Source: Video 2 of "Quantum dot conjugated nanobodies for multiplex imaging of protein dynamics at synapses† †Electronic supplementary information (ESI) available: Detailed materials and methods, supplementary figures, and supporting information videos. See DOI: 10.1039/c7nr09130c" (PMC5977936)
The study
The authors couple quantum dots (QDs) to small anti-GFP nanobodies and use them to track single GFP-tagged membrane proteins in cultured rat neurons and brain slices.

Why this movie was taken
It belongs to the work on the adhesion molecule NrCAM in growth cones of young axons, as the drug-treated counterpart of an untreated movie. Dissociated embryonic rat hippocampal neurons, 2 days in vitro, express NrCAM with GFP in its extracellular domain (green). They were treated with Cytochalasin D, which depolymerises actin filaments, then labelled with QD-nanobody; the red spots are taken to be QDs (605 nm emission) bound to GFP-NrCAM at the cell surface. Single panel, widefield microscope with 60x objective, heated perfusion (35–37 °C) with the drug present. 200 frames; frame interval and scale are not given for the movie.

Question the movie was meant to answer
How do QD-labelled NrCAM molecules move on the neuron surface when actin filaments are depolymerised?

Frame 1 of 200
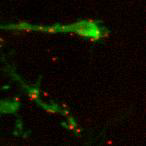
These young hippocampal neurons are extending processes whose growth cones carry NrCAM, an L1-family adhesion molecule that spans the membrane. In untreated growth cones, actin polymerises at the leading edge and myosin helps pull the network rearward. In its relative L1, the linker shootin1 couples the adhesion molecule to that flow, so adhesion outside becomes traction for growth (PMC10875621), while reversible ankyrin binding ties L1-family tails to the spectrin skeleton (PMC7876315). NrCAM could therefore be carried, held or free. Cytochalasin D caps filament barbed ends and disrupts the network, so the experiment asks whether surface NrCAM loses its directed rearward transport and is left to diffuse or stay anchored.

GFP-NrCAM outlines one straight neurite ending in a compact, club-shaped growth cone, and a thinner, kinked process with varicosities and short side branches. The cone's blunt shape, with only a faint fringe ahead of its bright core, and the other process's beading fit actin loss, though without a pre-drug frame they could be the cells' own shape. GFP reports the total pool, including internal vesicles, whereas QD-nanobody should mark only surface molecules; these dot the shaft, the cone's margin and the kinked process. QDs away from any visible neurite are probably stuck to the substrate, or on membrane too dim to see. One frame cannot reveal mobility.

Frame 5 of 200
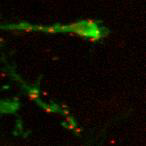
NrCAM on these actin-depleted neurons shows small, uncoordinated displacements and no shared rearward drift, although five frames of unknown interval are too few to rule out slow transport. Most QD-NrCAM on the growth cone margin, shaft and varicosities only jitters, which would fit confined or anchored molecules, perhaps held by adhesion or residual cytoskeleton. On the middle of the kinked process, a smeared signal becomes a compact spot slightly nearer the branch point: one receptor may have diffused and then paused, or one of two neighbouring QDs may have gone dark.

The distant QD beyond that process steps steadily in one direction while its neighbours stay put. That weakens the earlier suggestion that it is stuck to the substrate; it probably rides on thin, dim membrane, since a faint streak lies nearby. QDs that fade, vanish at the cone's front or appear elsewhere could simply be blinking. Only the QDs report change with time here: the GFP signal is probably one still picture laid under them, so it shows where membrane lies but cannot tell whether the cone advances or collapses.

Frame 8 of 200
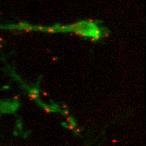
NrCAM at the growth cone's front still shows no sign of rearward transport. A QD appears in the dim fringe ahead of the bright core, where retrograde flow is normally strong in untreated cones, and holds its place over the next three frames. It is probably the QD lost from the cone's front earlier, back from a dark state, which would fit blinking better than removal by flow. That agrees with a disabled actin network, although adhesive anchoring or too short a wait would look the same.

Blinking also best explains the QD between the two neurites that brightens without moving and the one near the kinked process's proximal part that fades out. On that process, the mid-shaft receptor shifts slightly toward the branch point while its distal neighbours barely move, so these molecules are not being swept along together.

The distant QD pauses, then resumes its earlier direction in small steps. This is less steady than before; biased diffusion along thin, dim membrane remains a guess, and active transport is not excluded.

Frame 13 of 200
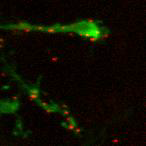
Individual NrCAM molecules on the same stretch of membrane are behaving independently. On the middle of the kinked process, one compact QD signal stretches and then resolves into two: one spot ends up nearer the branch point, while the other stays near the original site. This favours the earlier idea of two neighbouring QDs. One receptor probably diffuses along the membrane while its partner remains confined, a difference that bulk flow would not produce.

NrCAM in the growth cone's front fringe keeps its place, so rearward transport is still not visible. The distant QD has lost its steady run and now wavers back and forth, making continuous active transport less likely than diffusion or intermittent confinement.

The QD beside the proximal process returns and flickers at one position, as expected of blinking. The one next to the branch point dims over several frames with little displacement; slight defocus or blinking averaged within exposures fits better than clear lateral escape, though internalisation cannot be tested here.

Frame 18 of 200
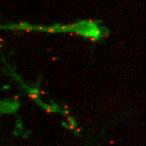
NrCAM on the kinked process behaves as a diffusing receptor should: the mobile molecule at mid-shaft reverses. Having separated toward the branch point, it wavers and returns to its confined neighbour, until their signals overlap as one elongated spot. Retrograde flow would not bring it back this way, so a local random walk is more likely. The QD near the distal tip disappears for one frame and returns in place, as blinking does.

The receptor beside the branch point regains full brightness and edges toward the shaft in small steps, so its earlier dimming was not permanent loss. The QD by the proximal process is not fixed, as the last note implied: it shifts away from the shaft, then disappears, through blinking or by leaving the field.

NrCAM in the cone's front fringe fades without moving rearward. The distant QD makes a short run toward the kinked process, then stalls, which fits intermittent confinement but leaves brief transport possible.

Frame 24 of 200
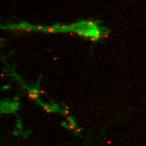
NrCAM keeps combining local wandering with long pauses, without shared rearward drift. On the kinked process, the mobile mid-shaft receptor separates from its confined neighbour and moves toward the branch point again. Out, back and out once more over a short stretch suggests diffusion within a limited region, although two blinking labels could exaggerate the motion. The receptor beside the branch point only jitters.

In the growth cone's front fringe, the QD brightens again and stays near its old position, so its fading was probably blinking. A receptor at the cone's side margin steps slightly inward, but its front neighbour does not follow.

The QD by the proximal process reappears at the field edge, vanishes for one frame and wavers there, so blinking and edge crossing may both explain its earlier loss. Between the neurites, the QD dims in place, leaving a faint GFP-channel spot, possibly a scrap of NrCAM-bearing membrane. The distant QD creeps haltingly toward the kinked process, so slow directed motion remains possible.

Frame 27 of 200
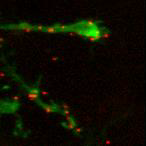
NrCAM beside the branch point now breaks from its jittering: over the last two frames the receptor moves away from the shaft, opposite to its earlier approach. Its spot is elongated at the end, probably because it moved during the exposure. This reversal fits diffusion on thin membrane too dim to see; active transport would more likely keep one direction.

At mid-shaft on the kinked process, the mobile receptor's separate spot disappears, leaving one compact signal at its confined neighbour. It either returned again or went dark, and these frames cannot separate the two. Farther along, one molecule shifts slightly off the shaft while the one next to it holds still.

The QD between the neurites brightens again beside the faint GFP-channel spot, then dims, supporting blinking on an immobile scrap. Two QDs on the growth cone's side margin fade, but the fringe and front receptors stay put, so no rearward flow is visible.

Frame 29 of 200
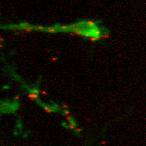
NrCAM on the kinked process still behaves as a locally confined diffuser. The compact mid-shaft signal stretches again by the last frame, with its new part on the branch-point side of the confined neighbour. This repeats the earlier excursion over the same short distance, so the mobile receptor probably stays within one small membrane region, although blinking of two close QDs could contribute. The receptor beside the branch point stops its outward move and shifts very slightly back, so that move was not the start of a sustained run.

The distant QD moves toward the kinked process again, with a small step and then a larger one, while its spot dims. Repeated moves in this direction keep slow or intermittent transport possible, but pauses and reversals still allow diffusion.

In the growth cone's front fringe, the QD becomes fainter and more smeared without clear rearward displacement. The QD by the proximal process vanishes from the field edge, through blinking or by crossing it.

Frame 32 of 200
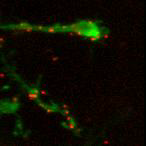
NrCAM at mid-shaft on the kinked process makes another excursion, farther from its confined neighbour this time. The stretched signal resolves into two, then the mobile part spreads along the shaft toward the branch point while the neighbour stays put. The last smear probably records movement within one exposure, so this receptor's accessible stretch may be longer than the small region proposed earlier; a blinking pair alone would not readily explain it.

The distant receptor reverses, stepping away from the kinked process, which weakens the case for sustained transport and favours a random walk. Near the thick neurite end, another QD-NrCAM edges toward its margin over successive frames, a short drift that diffusion could produce.

At the growth cone's front fringe, the QD becomes compact and bright again without moving rearward, so retrograde flow remains undetected. The kinked process's tip QD and one at the cone's side margin dim in place, as blinking would do, and a QD reappears at the field edge and holds there.

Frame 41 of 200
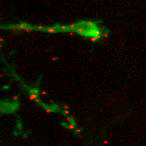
NrCAM on the kinked process can travel well beyond its earlier short excursions. The mobile mid-shaft receptor, last seen as a smear, becomes a compact spot and moves along the shaft to just beside the branch point, quickly at first and then in small steps. Its former neighbour stays put, as do most distal receptors, so this is one molecule's movement rather than bulk flow. The "small membrane region" suggested earlier was therefore too narrow. The one-way course could reflect brief transport, but its slowing and earlier reversals fit diffusion followed by trapping, probably among the NrCAM at the branch point.

The distant receptor steps toward the kinked process, pauses and returns almost to where it began, further favouring a random walk over sustained transport.

In the growth cone, the fringe receptor only jitters and another QD appears at the core's front edge and stays, through blinking or arrival by diffusion. Neither shows rearward flow. A distal QD on the kinked process vanishes once and returns in place, as blinking does.

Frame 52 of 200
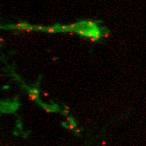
NrCAM at the branch point probably gains the mobile receptor. Its separate spot beside the branch point is gone within two frames, and QD signal appears on the branch point's far side, where mostly GFP showed before, and stays there. This would fit a short diffusive step into an NrCAM-rich region followed by trapping, supporting the last note's guess, but one QD going dark as another lights up would look the same.

The receptor beside the branch point first dims in place, then brightens while creeping away from the shaft in small steps that slow at the end. Given its earlier reversals, slow diffusion on dim membrane still explains this better than transport. The distant receptor holds still for most of the interval, dims, then edges slightly toward the kinked process.

In the growth cone, the fringe receptor only jitters. The QD at the core's front edge fades while one on the upper margin brightens in place, as blinking would do. Rearward flow remains undetected.

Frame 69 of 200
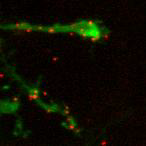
NrCAM in the growth cone now moves forward, against the direction of retrograde flow. A receptor that had sat on the rear part of the core slides toward the tip over about three frames (54–56), crossing roughly a quarter of the core, and then holds near its new place. From frame 61 a second QD shows at the rear site, by arrival or by leaving a dark state. Flow would not carry a surface molecule tipward, so diffusion between holding sites is more likely, although a QD at each site taking turns to shine could exaggerate the step. The fringe receptor dims and recovers near its old position, while a QD on the shaft behind the cone disappears, through blinking or unseen movement.

NrCAM on the kinked process is mostly held in place. The branch-point cluster keeps its QD signal, including the part on its far side, and resolves into a few neighbouring spots by the end. This persistence fits the proposed trapping of the mobile receptor, although individual molecules cannot be followed through the overlap. The receptor beside the branch point stops creeping outward and ends slightly closer to the shaft, again favouring slow, confined diffusion over transport. The distant receptor barely moves. The QDs between the neurites and at the thick neurite's end darken and return in place, as blinking does.

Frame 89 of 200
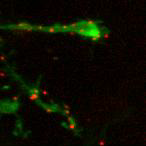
NrCAM enters the proximal kinked process and moves distally, toward the branch point. A QD-labelled receptor appears at the field edge and advances alongside the dim shaft, with its largest steps early and smaller ones later. Its position suggests neurite membrane. The slowing fits diffusion with growing confinement, but a short directed run cannot be excluded.

Far back on the shaft behind the growth cone, another receptor creeps rearward along a swelling and then returns forward past its starting point. That round trip is what a random walk would give and steady transport would not.

At the branch point, the clustered QDs merge and separate without dispersing, so these receptors remain confined, with blinking and overlap blurring their identities. The neighbouring receptor smears briefly, then recovers its compact shape nearly in place. The distant receptor reverses again, stepping slightly away before drifting toward the kinked process, further favouring a random walk.

In the growth cone, the fringe receptor stays put. The lower of the two rear-core QDs is lost, while signals return on the shaft and at the core's front edge; blinking or unseen movement could explain these. The QD between the neurites fades in place, leaving its faint scrap, as before.

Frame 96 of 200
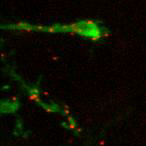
NrCAM trapping at the branch point may be loosening. QD signal extends from the cluster onto the start of the distal shaft and persists there for several frames. One receptor has perhaps diffused out of the NrCAM-rich region, so the trapping would be temporary, though a dark QD lighting up there would look the same. The rest of the cluster stays put, and the receptor beside it dims, smears and reappears slightly farther from the shaft, consistent with slow, confined wandering.

Beside the proximal process, one of the two receptors at the field edge fades and is lost there, while the other shifts slightly away from the branch point. Neither makes a sustained distal run, which favours diffusion for such movements.

In the growth cone, a rear-core QD wavers and ends smeared rearward, but the fringe receptor only dims nearly in place, so no shared rearward flow appears. The QD between the neurites brightens in place, as in its earlier blinking. The kinked process's tip QD, dark at first, lights up again where it was before, so it had probably only blinked. Beyond the tip, a separate dim QD drifts slightly inward from the field edge and may be loosely attached, since no membrane shows there.

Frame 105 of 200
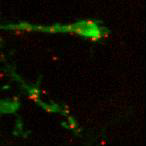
NrCAM at the branch point is still loosely held. The QD at the cluster's distal edge moves a little way onto the distal shaft, then returns to the cluster by the end, while the bulk of the cluster stays put. This out-and-back course suggests a receptor exploring the edge of its NrCAM-rich region rather than escaping, so the loosening suggested last time has not led to release. Overlap still leaves its identity uncertain.

The receptor beside the branch point almost disappears, recovers in place, then shifts slightly toward the shaft, as blinking plus slow local wandering would produce. A QD returns at the field edge beside the proximal process and stays.

On the shaft behind the growth cone, QD signal leaves a swelling's upper margin and appears just beyond its lower one. One receptor may have diffused around the neurite, though two blinking QDs are possible. In the cone, the smeared rear-core signal becomes compact again and the fringe receptor holds, so neither supports rearward flow. The kinked process's tip QD dims in place.

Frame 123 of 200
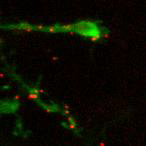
NrCAM beside the branch point is probably wandering on a thin membrane extension. While its QD is dark or nearly so, a faint GFP streak shows in the same place, pointing away from the branch point, and the receptor's earlier positions fall along that line. This is better evidence for the dim membrane assumed earlier. The QD then returns near its old position and, by the last frame, has stepped toward the shaft, so blinking followed by a short diffusive move fits best.

The branch-point receptors stay trapped: their signals draw together, then spread again across the cluster without leaving it. The distal-edge spot is no longer separate, supporting exploration rather than escape.

In the growth cone's core, a receptor again goes forward: it moves from the rear part toward the tip between frames 114 and 119, then dims and edges back slightly. This second tipward move over nearly the same stretch is hard to reconcile with retrograde flow and fits a random walk between the same two places. The upper-margin QD dims, recovers and finally disappears. At the cone's neck, one signal smears slightly rearward, but the fringe receptor holds, so no shared rearward flow appears. The kinked process's tip QD blinks in place, and the distant receptor only wavers.

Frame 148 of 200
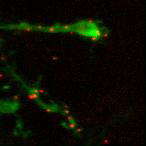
NrCAM stays mobile only in scattered places, and the largest move near the neurites is made by the distant receptor. It steps away from the kinked process early, slips back slightly, moves out again, then holds still. A faint GFP streak lies nearby, so diffusion on thin membrane interrupted by trapping fits better than its earlier approaches being transport.

At the branch point, the QD signals change arrangement but remain in the cluster. The receptor beside it makes a small excursion and returns, so both still look confined. By the proximal process, a QD appears at the field edge, shifts a little distally, then dims and partly returns, again without a sustained run.

In the growth cone, the upper-margin QD comes back midway and stays, supporting blinking, though arrival by diffusion is possible. The fringe receptor disappears once and returns nearly in place, while the kinked process's tip QD blinks. Rearward flow remains undetected. Far ahead of and beside the cone, a dim QD lingers at the field edge for about five frames before it is lost. A free QD in solution would not stay so long, so it is probably loosely attached or on unseen membrane.

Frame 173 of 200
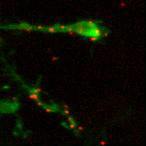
NrCAM trapping at the branch point does release receptors. QD signal in the cluster stretches toward the distal shaft, then becomes a separate spot there that stays nearly in place to the end, while the rest of the cluster remains. This corrects the earlier reading of exploration without escape: one receptor probably diffused out and paused, although a QD lighting up nearby could mimic the final step. The receptor beside the branch point instead ends close against the shaft, probably having diffused inward along its thin membrane.

In the growth cone's core, a receptor moves forward again (frames 152–158) and goes dark; a QD, perhaps the same one, then shows at the rear site, moves forward once more and slips back rearward while fading. Forward and rearward moves over one stretch argue against flow acting on it. On the shaft behind the cone, one receptor steps rearward in small steps. Its rearward neighbours stay put, as does the fringe receptor apart from dimming, so this is not shared flow; a random walk fits, but a brief individual run remains possible.

The distant receptor wavers and drifts slightly back toward the kinked process. That process's tip QD darkens and returns slightly off the tip, through blinking plus a small movement. Far beside the cone, a dim QD shows again at the field edge where one was lost earlier.

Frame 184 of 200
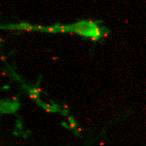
NrCAM released from the branch point now diffuses along the distal shaft. The receptor that had paused there moves distally in uneven steps, quickest in the middle, and ends next to the confined mid-shaft receptor. Its gradual course makes real escape more convincing than a second QD lighting up. A molecule, probably the same one, travelled this stretch the other way earlier, favouring a random walk between trapping sites. The cluster and the receptor beside it stay put. Farther along, one of two neighbouring QDs goes dark, through blinking or loss.

Behind the growth cone, a receptor leaves the neck and steps rearward along the shaft until it stops under the one that moved there before and now holds still. Its gradual course shows real movement rather than blinking. Two receptors have now gone rearward in turn and stopped at the same place, so that stretch probably holds NrCAM; slow rearward transport of these two is not excluded, but the fringe receptor only brightens in place, so shared flow remains undetected.

Far ahead of and beside the cone, a dim QD shifts progressively over many frames, lost once along the way. This is the longest move so far, yet too slow for a free QD, so it is probably loosely attached or on unseen membrane. On the proximal process, two QDs appear at the field edge and stay.

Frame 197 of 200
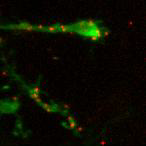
NrCAM around the branch point keeps exchanging between trapped and mobile states. The receptor beside it makes a quick excursion away from the shaft, then returns in smaller steps and ends against the cluster, as diffusion on the thin extension would produce. QD signal from the cluster's other side spreads faintly onto the distal shaft, becomes compact again, then separates into a spot there by the end. This probably reflects another loosely held receptor exploring or leaving, though blinking could contribute. At mid-shaft, the recently released receptor edges back toward the branch point, supporting a random walk.

Behind the growth cone, the two stacked QDs appear as one near the upper margin, then as two again, without moving rearward together. The fringe receptor blinks off and returns, so shared flow remains undetected. The far QD wanders back and forth instead of continuing its earlier progressive shift, which favours loose tethering or diffusion. One QD at the proximal field edge and the one between the neurites fade in place, probably into dark states.

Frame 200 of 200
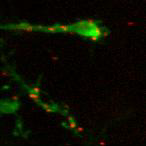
NrCAM keeps shuffling locally at the branch point as the movie ends, without a lasting escape. The spot that had just separated onto the distal shaft merges back with the cluster and then fades there, while QD signal spreads across the process to the cluster's far side. This fits a loosely held receptor exploring rather than leaving, although blinking could mimic both changes. Because several unrelated spots stretch the same way in the last frame, some of that widening is probably an imaging effect. The receptor beside the branch point and the mid-shaft pair hold their places.

A QD on the shaft behind the growth cone and one beside the distal kinked process dim in place, as blinking does. The fringe receptor dims without clear rearward movement. Over the whole movie, NrCAM alternates between trapping and individual wandering, with no visible shared rearward flow, as expected if Cytochalasin D disabled the actin network. The untreated movie is needed to show that the drug caused this.

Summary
NrCAM spans the membrane and can link outside adhesion to the actin network; in untreated cones, coupling to retrograde flow is expected to carry some of it rearward. Here, with Cytochalasin D present, surface NrCAM alternates between long holding and individual wandering. The frame interval is unknown, so times are frame numbers. The GFP signal is probably one still picture, so it maps the membrane but cannot show whether the cone advances or retracts.

In the growth cone, the fringe receptor stays near one place from frame 1 to 200, blinking at times. In the core, a receptor moves forward about a quarter of the core's length at frames 54–56, 114–119 and 152–158, with returns rearward in between or afterwards. On the kinked process, a mid-shaft receptor makes short excursions (frames 8–32), then reaches the branch point by frame 41 and probably joins its cluster by frame 52. A receptor, perhaps the same one, leaves the cluster by frame 173 and returns to mid-shaft by frame 184. The receptor beside the branch point moves out and back along one line and ends against the cluster. The distant receptor ends nearer the kinked process than it began, with pauses and reversals, so diffusion is likely but slow transport remains possible.

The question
The movie answers partly. QD-labelled NrCAM moves independently: most molecules jitter or stay held, while a few diffuse and are trapped again, without visible shared rearward flow. The core's forward moves and the fringe receptor's fixed position argue against flow acting on those molecules. On the shaft behind the cone, two receptors do step rearward in turn (frames 164–184), but both stop at one place beside neighbours that stay put.

In the untreated movie, QDs range more widely: the median squared displacement over eight frames is about 5.6 square pixels, against 0.8 here. That cone is spread with filopodia, whereas this one is blunt. Yet the untreated QDs also move both ways; one on a filopodium-like side branch runs inward and one later runs outward, so the pair does not show a uniform flow being switched off. With one untreated cell against this field, unequal labelling and no known interval or scale, this cannot prove that the drug caused the difference, and it gives no diffusion coefficients. Blinking and overlap also blur identities.

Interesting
1. Less movement under the drug would be unexpected if actin mainly fences receptors in: in hippocampal neurons, latrunculin increased the movement of the most confined EphB2 receptors (PMC6297241). NrCAM may instead be held by adhesion or by ankyrin and spectrin, or these QDs may be stuck. Confidence is low with so few cells. Imaging the same cone before and after the drug, at known interval and scale, would test it.

2. The branch point repeatedly holds and releases NrCAM (frames 41–52, 148–184). It could be an adhesion site or an ankyrin/spectrin-rich domain that survives actin loss. Confidence is moderate, because overlapping QDs blink. Two-colour sparse labelling, ankyrin-binding mutants and ankyrin/spectrin staining could test this.

3. A receptor travels on a very thin extension beside the branch point: its positions over the whole movie fall along a faint GFP streak. Such extensions might be retraction fibres or remnants of filopodia that persist under the drug and store surface NrCAM. Confidence is fairly good that membrane is there, low about its nature. A membrane dye, actin and tubulin labels, and imaging before and after drug addition would test this.

